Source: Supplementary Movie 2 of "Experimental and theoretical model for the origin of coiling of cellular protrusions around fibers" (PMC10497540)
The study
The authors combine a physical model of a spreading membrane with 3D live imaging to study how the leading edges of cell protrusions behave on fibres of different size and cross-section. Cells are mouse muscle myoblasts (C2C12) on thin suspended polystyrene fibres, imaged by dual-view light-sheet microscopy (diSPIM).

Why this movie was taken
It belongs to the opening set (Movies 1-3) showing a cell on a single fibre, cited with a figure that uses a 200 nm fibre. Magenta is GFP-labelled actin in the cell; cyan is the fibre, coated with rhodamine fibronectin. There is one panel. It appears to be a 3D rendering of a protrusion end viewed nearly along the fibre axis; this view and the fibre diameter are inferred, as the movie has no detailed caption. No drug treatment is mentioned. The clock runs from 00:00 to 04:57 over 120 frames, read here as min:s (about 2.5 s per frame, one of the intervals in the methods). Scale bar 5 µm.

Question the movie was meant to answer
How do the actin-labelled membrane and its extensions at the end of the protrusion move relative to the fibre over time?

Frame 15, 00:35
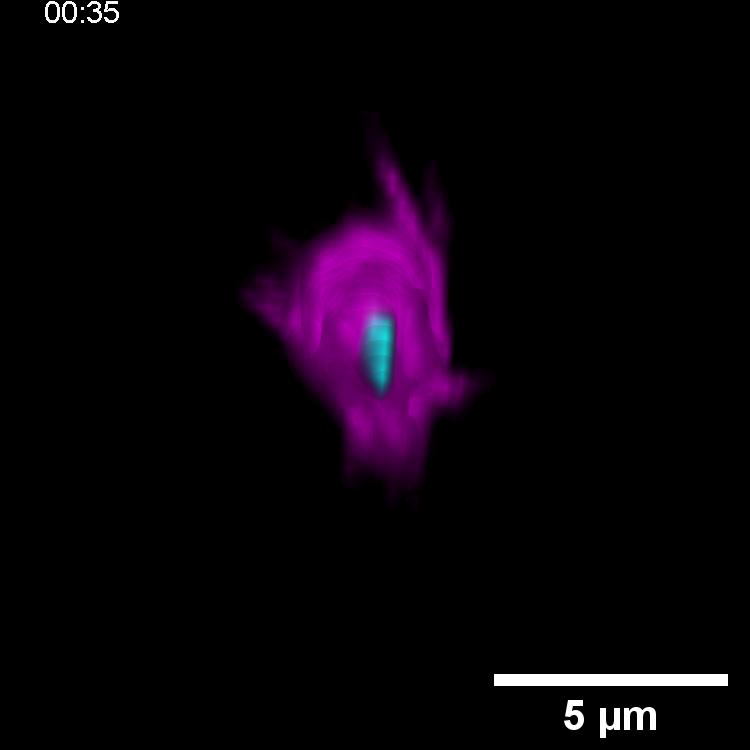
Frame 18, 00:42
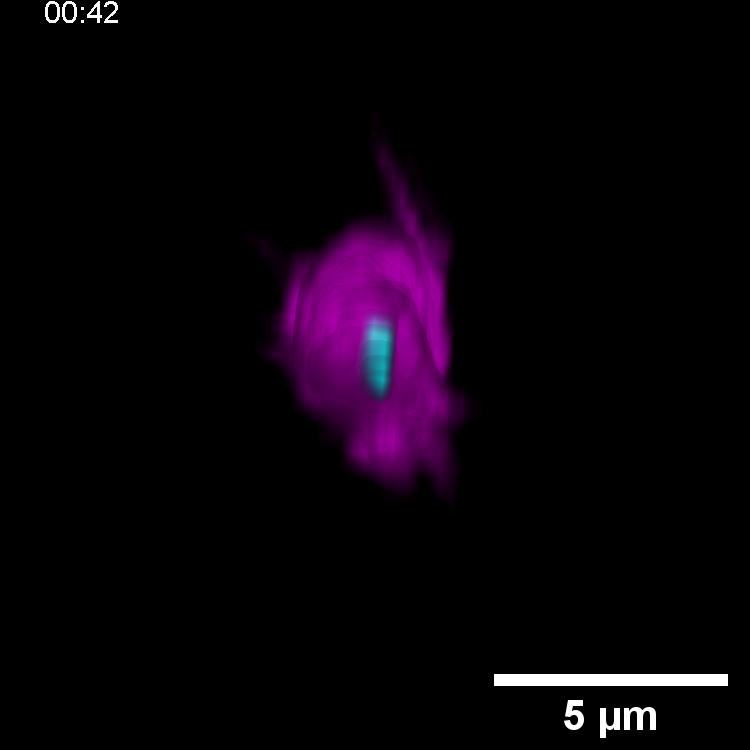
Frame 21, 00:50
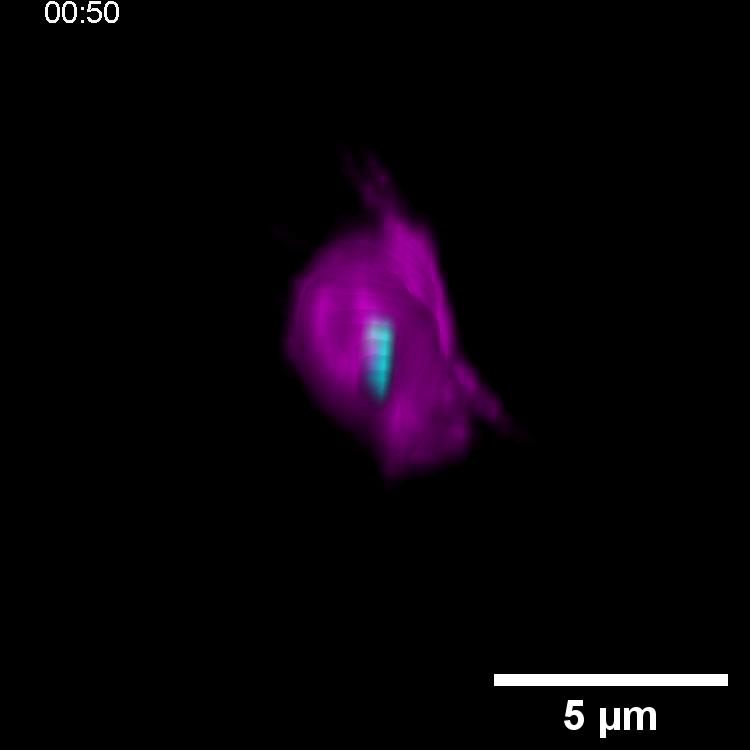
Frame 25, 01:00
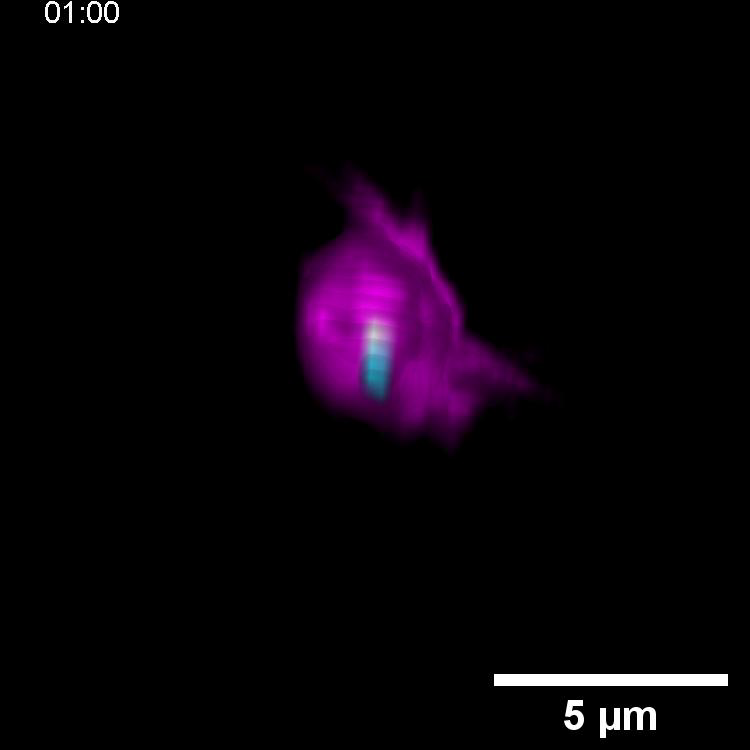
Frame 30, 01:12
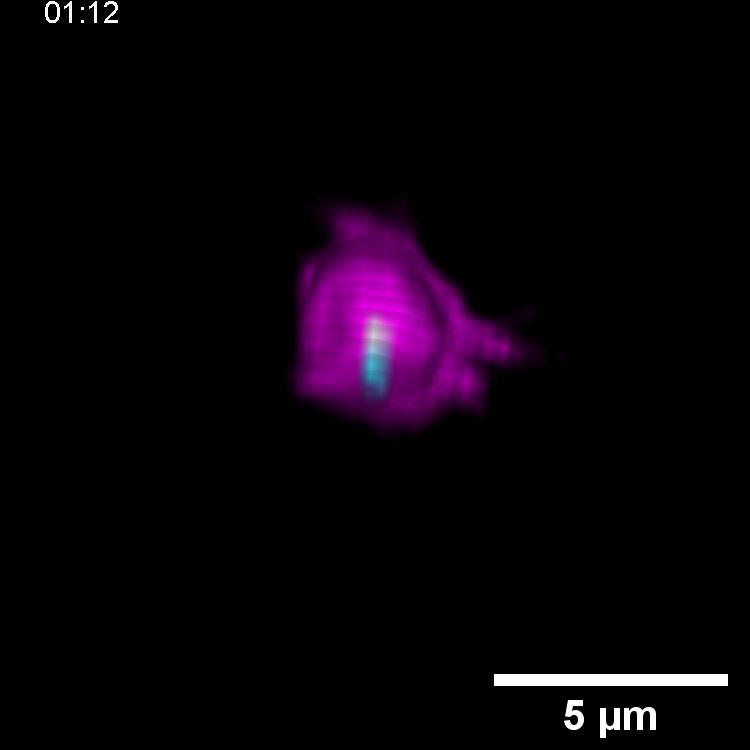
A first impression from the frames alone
Two extensions on opposite sides of the fibre reverse and swing together, one by about a quarter turn. Frames: the fin first sweeps in one sense (frames 1-7). From about 00:37 the prong across the fibre circles about 80° in the other sense and becomes the stalk, while the fin tips back in that same sense. The fibre hardly moves, so a turning view is unlikely. Known: twisting of actin shafts can swing filopodia, and protrusions can wrap around fibres. Inference: a reversal shared by widely separated extensions points to mechanical coupling (core torsion, or tension in a shared sheet), not steady one-handed coiling. Part of the prong's swing may be regrowth of the old flank spike.

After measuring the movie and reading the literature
Two cell extensions briefly swing around a fibre
At one tip of a muscle-precursor cell gripping a thin fibre, an actin spike swings about a quarter turn while a fin on the other side turns back the same way once, but linkage between them is not shown and the authors already plot both motions as ordinary coiling.

First, what failed or could not be done. Coupling needs repeated co-rotation in many tips, 3D data and perturbation. None is available: this is one event at one tip of one cell, and the single other tip tested (S20) shows none, although the test detects a rotated control at the same resolution.

The movement itself is real. I unwrapped the actin edge into angle around the fibre. The fin moves from about 108 to 83 degrees by frames 15-18, then returns to 100 by frames 30-32. The prong goes from 285 at frame 16 to 358 at frame 26 and 371 at frame 31, fastest at frames 18-22. The fibre barely moves and no frames are repeated. Frame 19 is ambiguous: the spike sinks into a fan before the stalk appears, so part of the swing may be merging or regrowth.

The claim that both extensions reverse is weaker. The authors' Movie S19 appears to show the same tip end-on. Their tracks show the fin going out and back by about 40 degrees, while the prong pauses and then advances from 15 to 106 degrees, starting before the fin has fully turned.

Fin and prong steps share a sign in 13 cases and oppose in 11; agreement is confined to frames 18-32, 8 against 2. In frames 1-12 the left side turns with the opposite hand to the top and right, which rigid core torsion should not allow. Opposite sides are uncorrelated over the movie, whereas synthetic rigid rotation gives r of 0.85-0.95.

Some results favour a shared turn. All eight sectors have net rotation of one sign in frames 15-31, and the top correlates with the right and bottom in frames 1-32. But a window of such agreement arises in about 10% of independently shifted series, a figure likely too low because sectors overlap, and the correlations weaken or change sign afterwards.

The best reading, an inference, is that several ruffles coil locally in both directions and two coincide in hand for about half a minute. Recoil of a shared sheet as the tip collapses is possible but untested.

The source paper already contains the motions: S19 tracks both extensions, and Fig 1B and D appear to plot them. It reports rotation in both directions at once and commonly incomplete, back-and-forth tracks. It does not test synchrony. Actin-shaft twist in single filopodia is also known. What remains new is only an open question, so the score is low.

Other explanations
(a) Rigid torsion of a shared core (about 3%): predicts all sectors turn alike; against it, opposite hands in frames 1-12, unequal timing and size, no correlation after frame 32. (b) Transient recoil or tension in a shared sheet as the tip collapses (about 15%): fits the 8-of-8 same sign in frames 15-31 and a fin that follows the prong by some frames; against it, the 0.10 chance level, prong +46 deg while fin +5 deg at frames 18-22, and one event. Untested: no membrane label, force or perturbation. (c) Prong retracts and the flank spike becomes the stalk (about 25% as a contributor, compatible with the best explanation): frame 19 ambiguous, though the authors tracked one ruffle. (d) Turning view or fibre drift (about 1%): fibre static. (e) Axial motion seen at a tilt: can explain some y streaming, not x shifts.

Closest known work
PMC10497540 (source, opened) is nearest: both motions tracked, mixed-hand coiling reported. Left as new: only the question whether opposite extensions are synchronised, which one event cannot answer. PMC8960877 (passages opened): filopodia rotate and coil by twist in the actin shaft, 51% counterclockwise, 9% clockwise, 40% unclear of 68 tips; single filopodia, not several extensions of a tip on a fibre. PMC5736583 (passages opened): growth-cone filopodia, right-screw rotation with retraction; no fibre. PMC9982589 (passages opened): coiling cycles at protrusion tips on suspended fibres, coil width reduced without IRSp53; no opposite-side angle comparison in those passages. PMC5651867 and PMC12867714 seen only as search openings.

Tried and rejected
Circular-shift p values for frames 1-32 (p about 0) rejected as proof: one turnaround, smoothed series, overlapping windows. S19 sector velocities and grey kymograph down-weighted: track overlays contaminate the actin channel; S20 carries overlays too, so its null is not clean. Lagged fin/prong correlation not used as evidence: 13 lags, 31 steps, uncorrected. Fig 1B timing rejected for inconsistent axes. Could not be run: 3D angular velocities, many tips, myosin/formin inhibition, membrane marker. Handedness as seen by the cell not assigned.

